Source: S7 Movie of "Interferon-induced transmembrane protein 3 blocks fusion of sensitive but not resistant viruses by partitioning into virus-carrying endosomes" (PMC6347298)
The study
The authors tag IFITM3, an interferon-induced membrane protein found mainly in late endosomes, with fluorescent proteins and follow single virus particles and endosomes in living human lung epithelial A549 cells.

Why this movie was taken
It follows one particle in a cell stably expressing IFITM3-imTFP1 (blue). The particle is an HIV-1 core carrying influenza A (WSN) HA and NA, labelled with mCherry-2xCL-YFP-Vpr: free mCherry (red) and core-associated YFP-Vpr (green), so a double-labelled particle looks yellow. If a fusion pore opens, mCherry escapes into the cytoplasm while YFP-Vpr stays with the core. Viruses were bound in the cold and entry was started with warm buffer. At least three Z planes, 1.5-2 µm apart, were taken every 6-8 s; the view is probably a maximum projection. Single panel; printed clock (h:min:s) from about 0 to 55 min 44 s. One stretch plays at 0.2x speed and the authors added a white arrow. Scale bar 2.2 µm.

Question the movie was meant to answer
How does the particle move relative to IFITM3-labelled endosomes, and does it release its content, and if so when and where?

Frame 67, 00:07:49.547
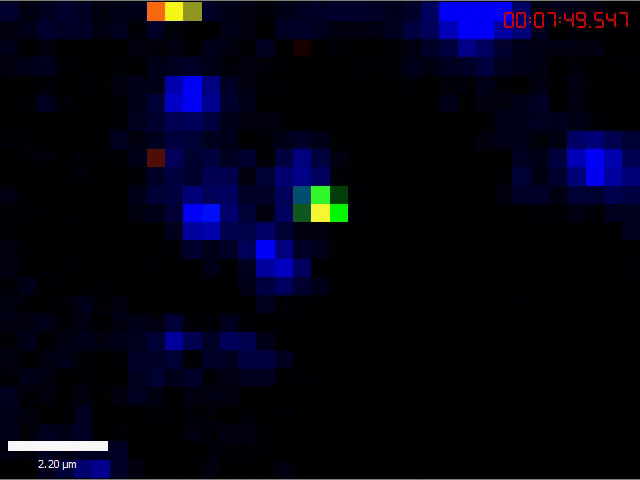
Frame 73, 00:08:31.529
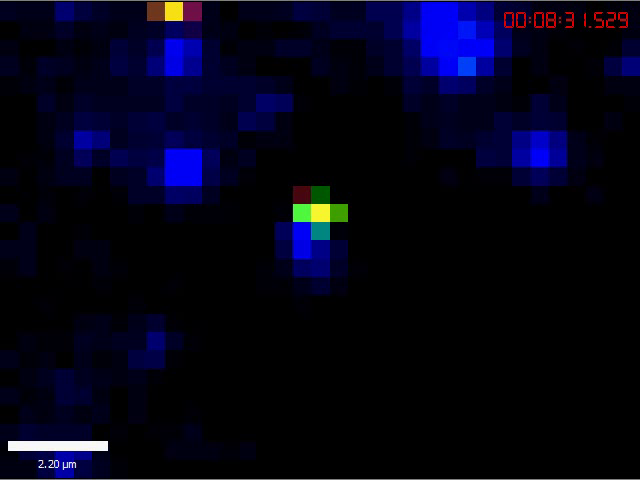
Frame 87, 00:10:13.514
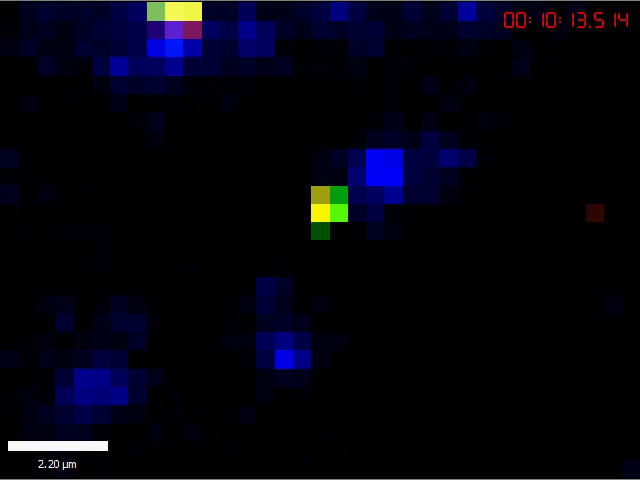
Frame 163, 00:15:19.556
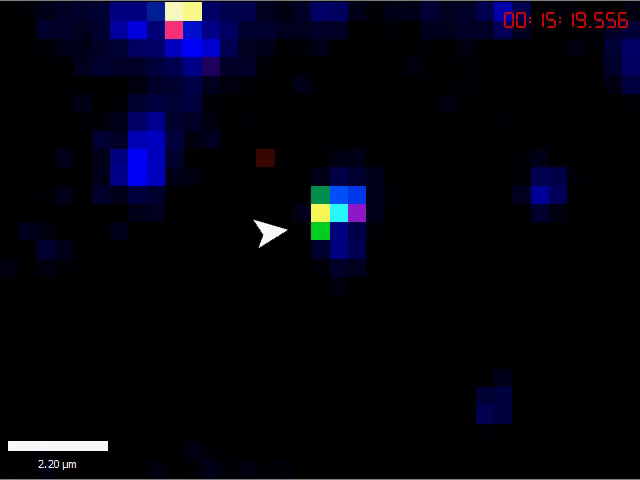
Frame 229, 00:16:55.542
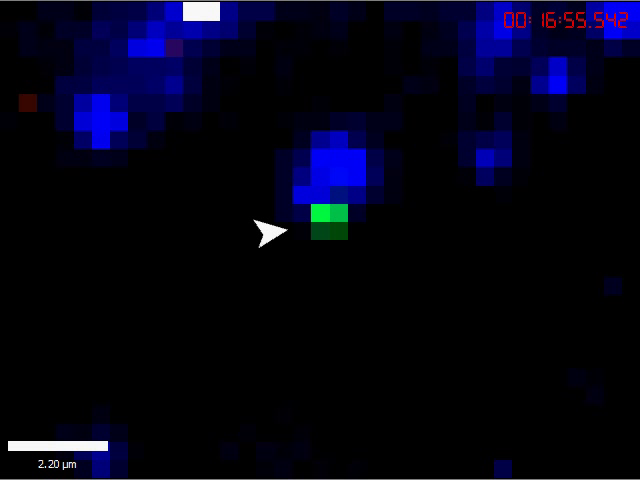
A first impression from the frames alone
Content release seconds after an IFITM3 endosome visits and leaves, a possible kiss-then-fuse sequence. Seen: the virus keeps mCherry through repeated brief contacts. One IFITM3 endosome then overlaps it broadly at 15:19-15:25 and stands about 1.4-1.5 µm off at 15:43 and 15:49. mCherry is present at 15:43 and gone at 15:49, while YFP-Vpr stays. Known: HA needs low pH, and endosomes can exchange content by brief contact. Inference: the visit may have delivered acid or lipid to an IFITM3-poor compartment without leaving enough IFITM3 to block the pore. The opposite reading also fits: IFITM3 contact held the virus back and release followed once it left. Coincidence is quite possible, since visits were frequent, and a projection hides depth.

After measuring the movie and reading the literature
Virus releases content between brushes with IFITM3 endosomes
One virus particle lost its internal red marker within 6 seconds, in a short gap between repeated apparent overlaps with IFITM3-labelled endosomes; the authors already published this event as a chance overlap, and nothing measured here shows that the contact caused the release.

What cannot be tested comes first. Whether contact caused release needs many events against shuffled tracks, the raw Z planes and a pH or lipid reporter. None is available here, and this is one event.

The event itself is real. The particle carries mCherry and YFP-Vpr at 15:43 and only YFP at 15:49 (clock). Summed red falls from 829 to 1 and stays gone, green is unchanged for about 40 s, and a neighbouring virus stays red. This is single-particle content release, not bleaching or a lost channel.

An IFITM3 endosome overlaps the particle at 15:19-15:25 (0.33 and 0.24 um) and lies about 1.3 um away at 15:43 and 15:49. But 'visits and leaves' isolates one gap from a longer episode. A blue endosome is back within 0.8 um at 15:55, and overlap is more frequent after release (88% of time) than just before (67%). The same gap-after-overlap pattern occurs in 4 of 29 intervals, and release coincides with one. Motion is uncoupled: the virus steps 0.08 um, the endosome 0.53 um, correlation -0.19, p = 0.88.

Some evidence goes against pure chance. Overlap was rare for 14 minutes, and the episode began about a minute before release; outside it only 7-14% of instants follow an overlap within a minute. IFITM3 spots are mostly LysoTracker-positive (84%). The depth argument is also soft: planes are 1.5-2 um apart, the plotted offset looks like about 1 um, and S3B still shows strong mTFP spikes before release. Against reading much into this, the authors picked the movie to show fusion near such an endosome.

Other movies give 0 of 3 convincing repeats. In S6 contact precedes release by about 7 min. In S9 a projected overlap precedes release by about 12 s, but the paper's trace shows almost no blue then. In S11 no bright endosome is on the particle at release and spikes follow it. S5 shows true co-trafficking, without release.

S3 Fig already prints these two time points, the spikes and the 3D tracks; the text calls it false colocalization. Nearest other work opened, PMC4065388, shows virus vesicles merging with marked endosomes, acidifying and then fusing, but with retained marker and another virus. No paper found in my searches reports IFITM3-endosome contact triggering influenza fusion.

Verdict: observation confirmed and already in the source. Chance proximity is the best reading (about 72%); kiss-then-fuse is untested and unlikely (about 5-7%).

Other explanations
1) Shared cause (about 14%): arrival in an endosome-rich region or maturation stage raises both crowding and fusion. For: overlap 1.4% before, then persistent. Against: virus steps are only 0.08 um; no Rab or pH marker.

2) Kiss-then-fuse, acid or lipid delivered (about 7%). For: closest pass 18-24 s before the last mCherry-positive frame; IFITM3 endosomes mostly acidic; spikes in S3B. Against: 0 of 3 convincing repeats, no blue retained, uncoupled motion, authors' Z offset. YFP shows no step at release (850 to 854), so it gives no sign of acid change, though it is not a calibrated sensor here.

3) IFITM3 contact restrains, departure releases (about 5%). For: release in a gap. Against: about 14 min with almost no contact and no release; other gaps without release earlier in the episode.

4) Bleaching, focus or clipping (about 2%). Against: one-step loss with YFP steady, neighbour still red, and S3B drops too.

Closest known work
Nearest: PMC6347298 (source, opened): same event, contacts, trace and 3D tracks. Left as new: only my counts (gap frequency, uncoupled motion, baseline contact rate), which do not establish a new phenomenon.
PMC4065388 (opened at passages): ASLV vesicles merge with Rab5 endosomes, acidify, then fuse; marker retained, different virus.
PMC3974867 (opened at passages): IFITM3 blocks IAV content release after hemifusion; no visible IFITM3 endosomes.
PMC6631848 (opened at passages): IFITM3 clusters on IAV vesicles over hours.
PMC9359993 (search opening only): endosome kiss-and-run without viral fusion.

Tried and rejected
Bleed-through: first check contaminated by bar, arrow or clock pixels; redone on 401 clean saturated-blue pixels, G median 0 (95th percentile 15), R 0, so blue does not fake red or green at this display scaling. First window null (14% and 31%) included the episode itself and understated how unusual its onset was; replaced by a check (7% and 14%). S9 was first counted as a loose repeat from the projection; withdrawn after Fig 4E. S11 was first judged on sparse frames; rechecked at release. Control points had overlap in 14.6-15.75 min in 29% of cases. Limits: one event, every second frame kept, times in checks partly interpolated; other movies viewed, not tracked.

